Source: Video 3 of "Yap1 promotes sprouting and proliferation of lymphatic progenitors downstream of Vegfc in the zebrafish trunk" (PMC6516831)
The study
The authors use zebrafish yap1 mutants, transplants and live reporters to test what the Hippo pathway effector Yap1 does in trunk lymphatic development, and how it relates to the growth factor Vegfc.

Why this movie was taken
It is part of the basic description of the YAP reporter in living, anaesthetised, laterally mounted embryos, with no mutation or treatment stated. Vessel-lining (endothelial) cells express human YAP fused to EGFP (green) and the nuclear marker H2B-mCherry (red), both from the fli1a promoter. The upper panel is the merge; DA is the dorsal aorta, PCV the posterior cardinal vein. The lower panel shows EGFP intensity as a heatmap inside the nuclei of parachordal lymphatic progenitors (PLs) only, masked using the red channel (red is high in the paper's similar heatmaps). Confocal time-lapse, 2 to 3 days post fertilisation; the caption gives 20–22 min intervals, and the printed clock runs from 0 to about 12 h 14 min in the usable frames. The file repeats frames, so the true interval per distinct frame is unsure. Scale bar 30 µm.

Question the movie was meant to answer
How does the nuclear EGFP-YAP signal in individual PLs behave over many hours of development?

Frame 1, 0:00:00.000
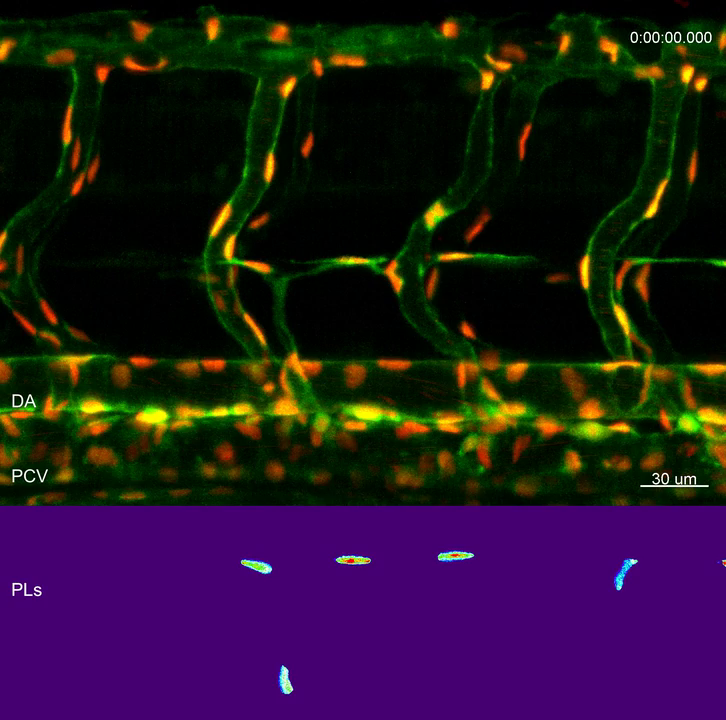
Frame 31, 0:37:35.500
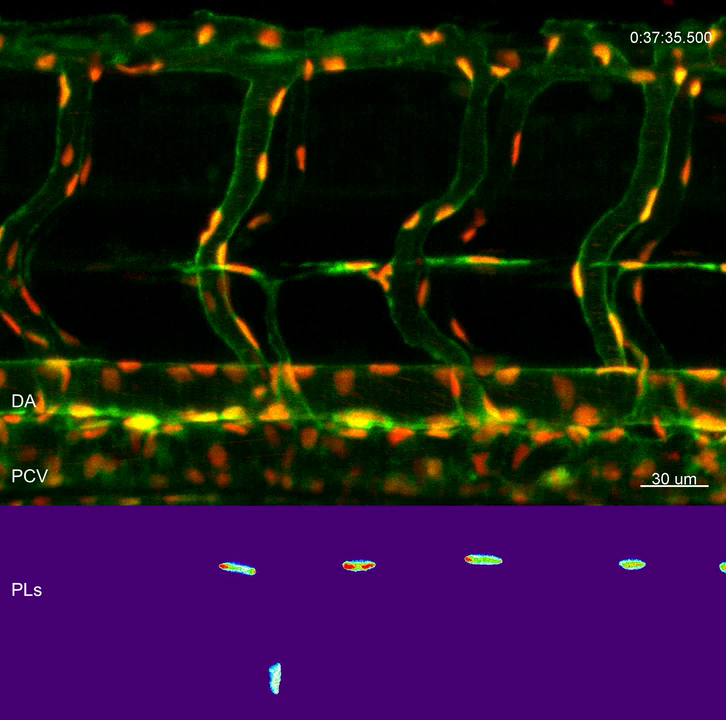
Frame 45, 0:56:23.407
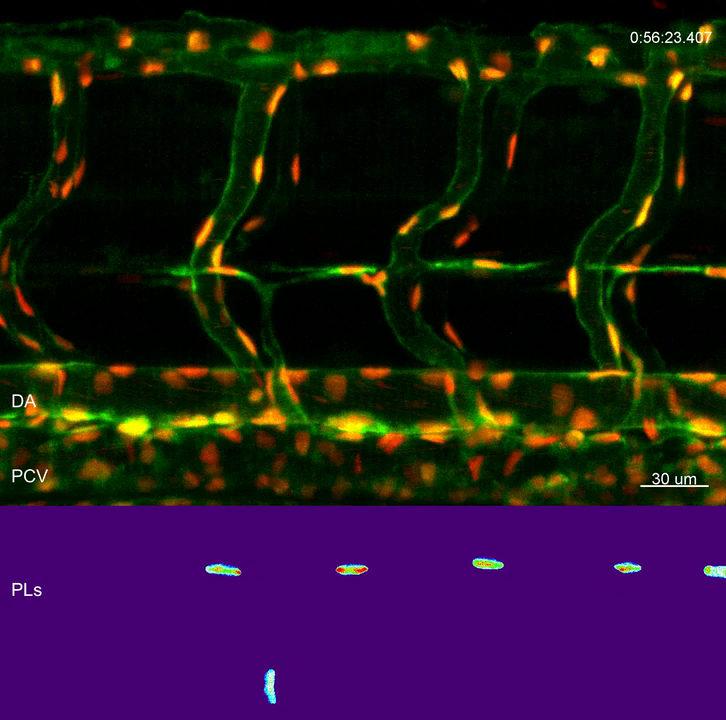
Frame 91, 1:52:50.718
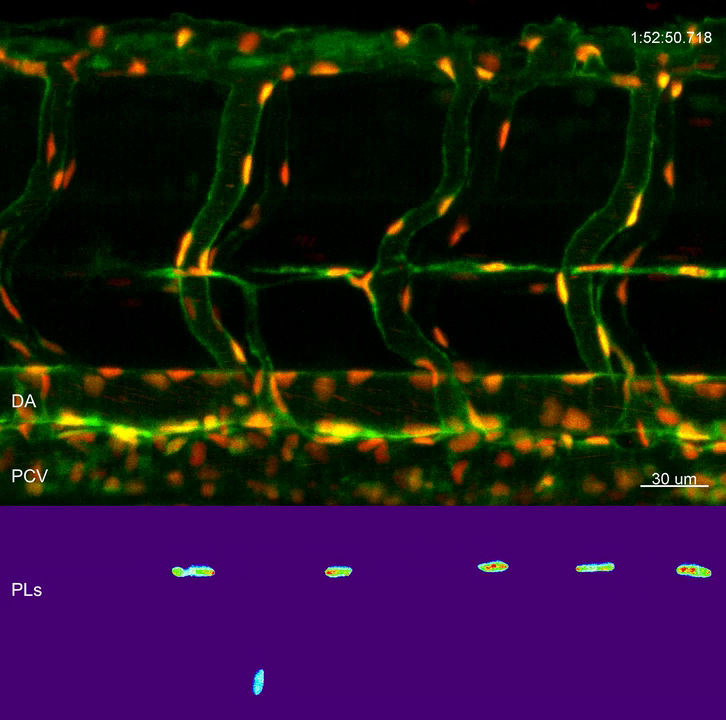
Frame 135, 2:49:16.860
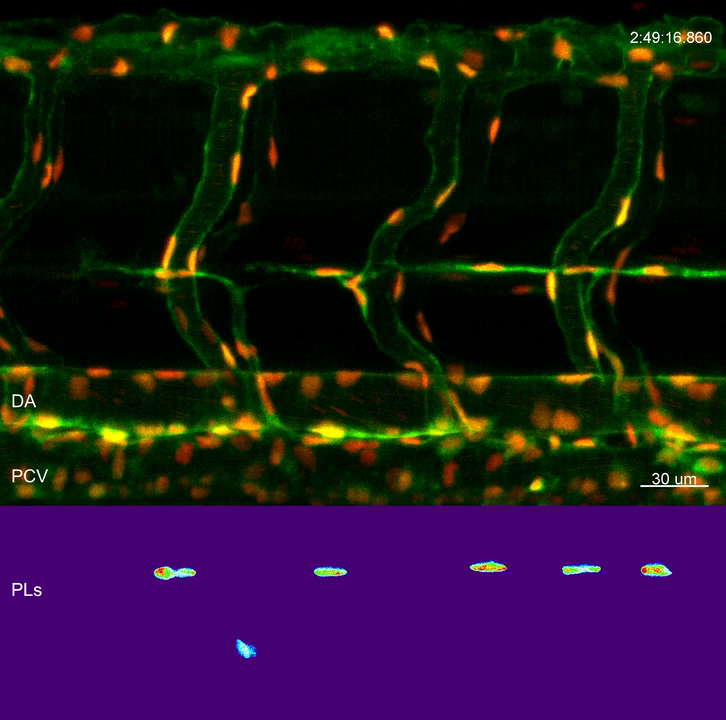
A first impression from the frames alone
The stalk PL has a slow dip and recovery in YAP relative to H2B, with recovery on leaving the stalk. Seen: this nucleus is low from the start and falls further while in the stalk. It is dimmest near 6:54, when most stretched, then rises to intermediate as it lies along the myoseptum and keeps that level. The earlier notes record its EGFP-YAP relative to H2B roughly halving and returning, against a field in which both signals dim. Inference: the stalk may keep Hippo signalling high and the myoseptum may relieve it, so position rather than movement or stretch would set YAP. The mask samples only part of the nucleus near the minimum, so depth and reorientation remain rivals.

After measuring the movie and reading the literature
Cells joining the midline gain YAP signal
In one zebrafish embryo, both of the lymphatic precursor cells seen turning from a vertical stalk onto the body's midline line showed more YAP relative to a nuclear marker afterwards, but the earlier "dip" is mostly overlap in the projected image and the cause is untested.

Two precursors turn from a stalk onto the horizontal myoseptum in this movie. In 2 of 2, YAP relative to the nuclear marker is higher after the turn. That is the strongest statement I keep; it comes from one embryo, and in one of the two only a single stalk time point exists. The deciding tests could not be run: the 3D stacks, a Hippo or TEAD readout in the same cells, and Vegfc or Flt4 loss.

The first reader described a slow dip and recovery in the cell that climbs from beside the aorta. The raw ratio does go from 0.63 to about 0.4 and back above 0.6 while the field stays level. The two halves have different standing.

The fall is not secure. The cell begins over the aorta in projection. With adjacent green subtracted there is no fall (0.14 to 0.15), although heatmap over red does fall, 0.38 to 0.26. The dimmest point, 6:54, is dim in both colours: H2B has dropped from 204 to 75 and the mask holds 70 of 253 outlined pixels. Stretch is not the cause, since the ratio is at its plateau hours earlier.

The rise is better supported. In the centre of the nucleus the ratio goes from 0.35 to 0.50, or 0.15 to 0.27 after cytoplasm subtraction; heatmap over red goes from 0.26 to 0.33. No frame of 223 from other precursors is below the stalk median, though on the subtracted measure 5% are. I had first judged the rise mostly optical, because the nucleus is far greener at its myoseptal end while bending. That contamination is there in both cells, but end pixels are also raised in the stalk, and surrounding green predicts the ratio only weakly (rho 0.13). An optical cause remains possible at about 30%, because light from above and below the nucleus cannot be removed.

The explanation offered, Hippo held high by the stalk and relieved by position, is untested. Against a simple rule of place, one precursor on the myoseptum ranges from 0.99 to 0.47 and another track from 0.46 to 0.64. Nuclei at the base of the same stalk read 0.40-0.74, over the aorta. The paper marks TEAD-reporter activity in vein sprouts.

The paper already reports that YAP in single precursors changes over hours, with some tracks low then high. What I did not find there is the link in time to leaving the stalk. No other movie opened can test it.

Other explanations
1) Optical only: bright cord mixing into a thin nucleus (about 30%). For: end-to-end gradient within both turning nuclei (2 of 2); cord green about 55-180 beside them; the second PL rises within 19 min. Against: central, cytoplasm-subtracted and heatmap measures still rise.
2) The stated cause, Hippo high in the stalk and relieved by the myoseptum, with position setting YAP (about 10%; this is one possible cause of the best explanation, not a separate share). For: 2 of 2 arrivals rise, and stalk values are below nearly all other PL frames. Against: a myoseptal PL varies from 0.99 to 0.47 without entering a stalk, and another myoseptal track spans 0.46-0.64; nuclei at the base of the same stalk later read 0.45-0.74 (4 frames; 0.40-0.44 in 2 early frames), though over the aorta; the paper marks TEAD-reporter activity in vein sprouts. No Hippo readout.
3) Stretch lowers YAP (below 5%): the ratio is at plateau at 3.1-3.5 h, before stretching.
4) Depth or colour-dependent loss (about 10%): both colours dim in the stalk; z unavailable. Matched-red stacks still differ.
5) Bleaching, black level, drift, tracking error: rejected as main causes.
6) Nuclear import: projected nuclear/cytoplasmic green about 1.8-2.7 from 3.1-6.6 h, 1.07 at 6:54 (outline fails), 2.4-4.5 after 7.5 h. Suggestive; the ring includes background.

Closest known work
PMC6516831 (source; opened) is nearest: same cells, reporter and movie, with hours-long YAP changes in single PLs. What is left as new is only the timing: the rise coincides with leaving the stalk in 2 of 2 cells.
PMC8767199 (opened in part): live YAP reporter in mouse, strong nuclear YAP in migrating head cells; no such turn.
PMC6033906 (opened in part): zebrafish Yap/Taz reporter and mutants in vein development; no live nuclear YAP in PLs in the passages read.
PMC10427377 (abstract only): long confinement lowers YAP activity in cultured cells; similar idea, in vitro.
PMC7758626 (abstract only): YAP/TAZ maintain PROX1 in lymphatic valves in response to VEGF-C; no such turn mentioned.

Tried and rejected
My own first conclusion, that the change is mostly optical: withdrawn for the rise after checks, kept for much of the fall and the minimum. Bleaching and black level. Stacks after 10.3 h as the recovered level (vessel nucleus overlaps). Nuclei at the stalk base as controls: over the aorta, not decisive. Rank-test p 0.0006: not relied on, serial points from one cell. In the automatic myoseptal tracks identities were only spot-checked by eye, for one PL. Heatmap levels were read with an approximate colour scale. Literature: six searches, open papers only.

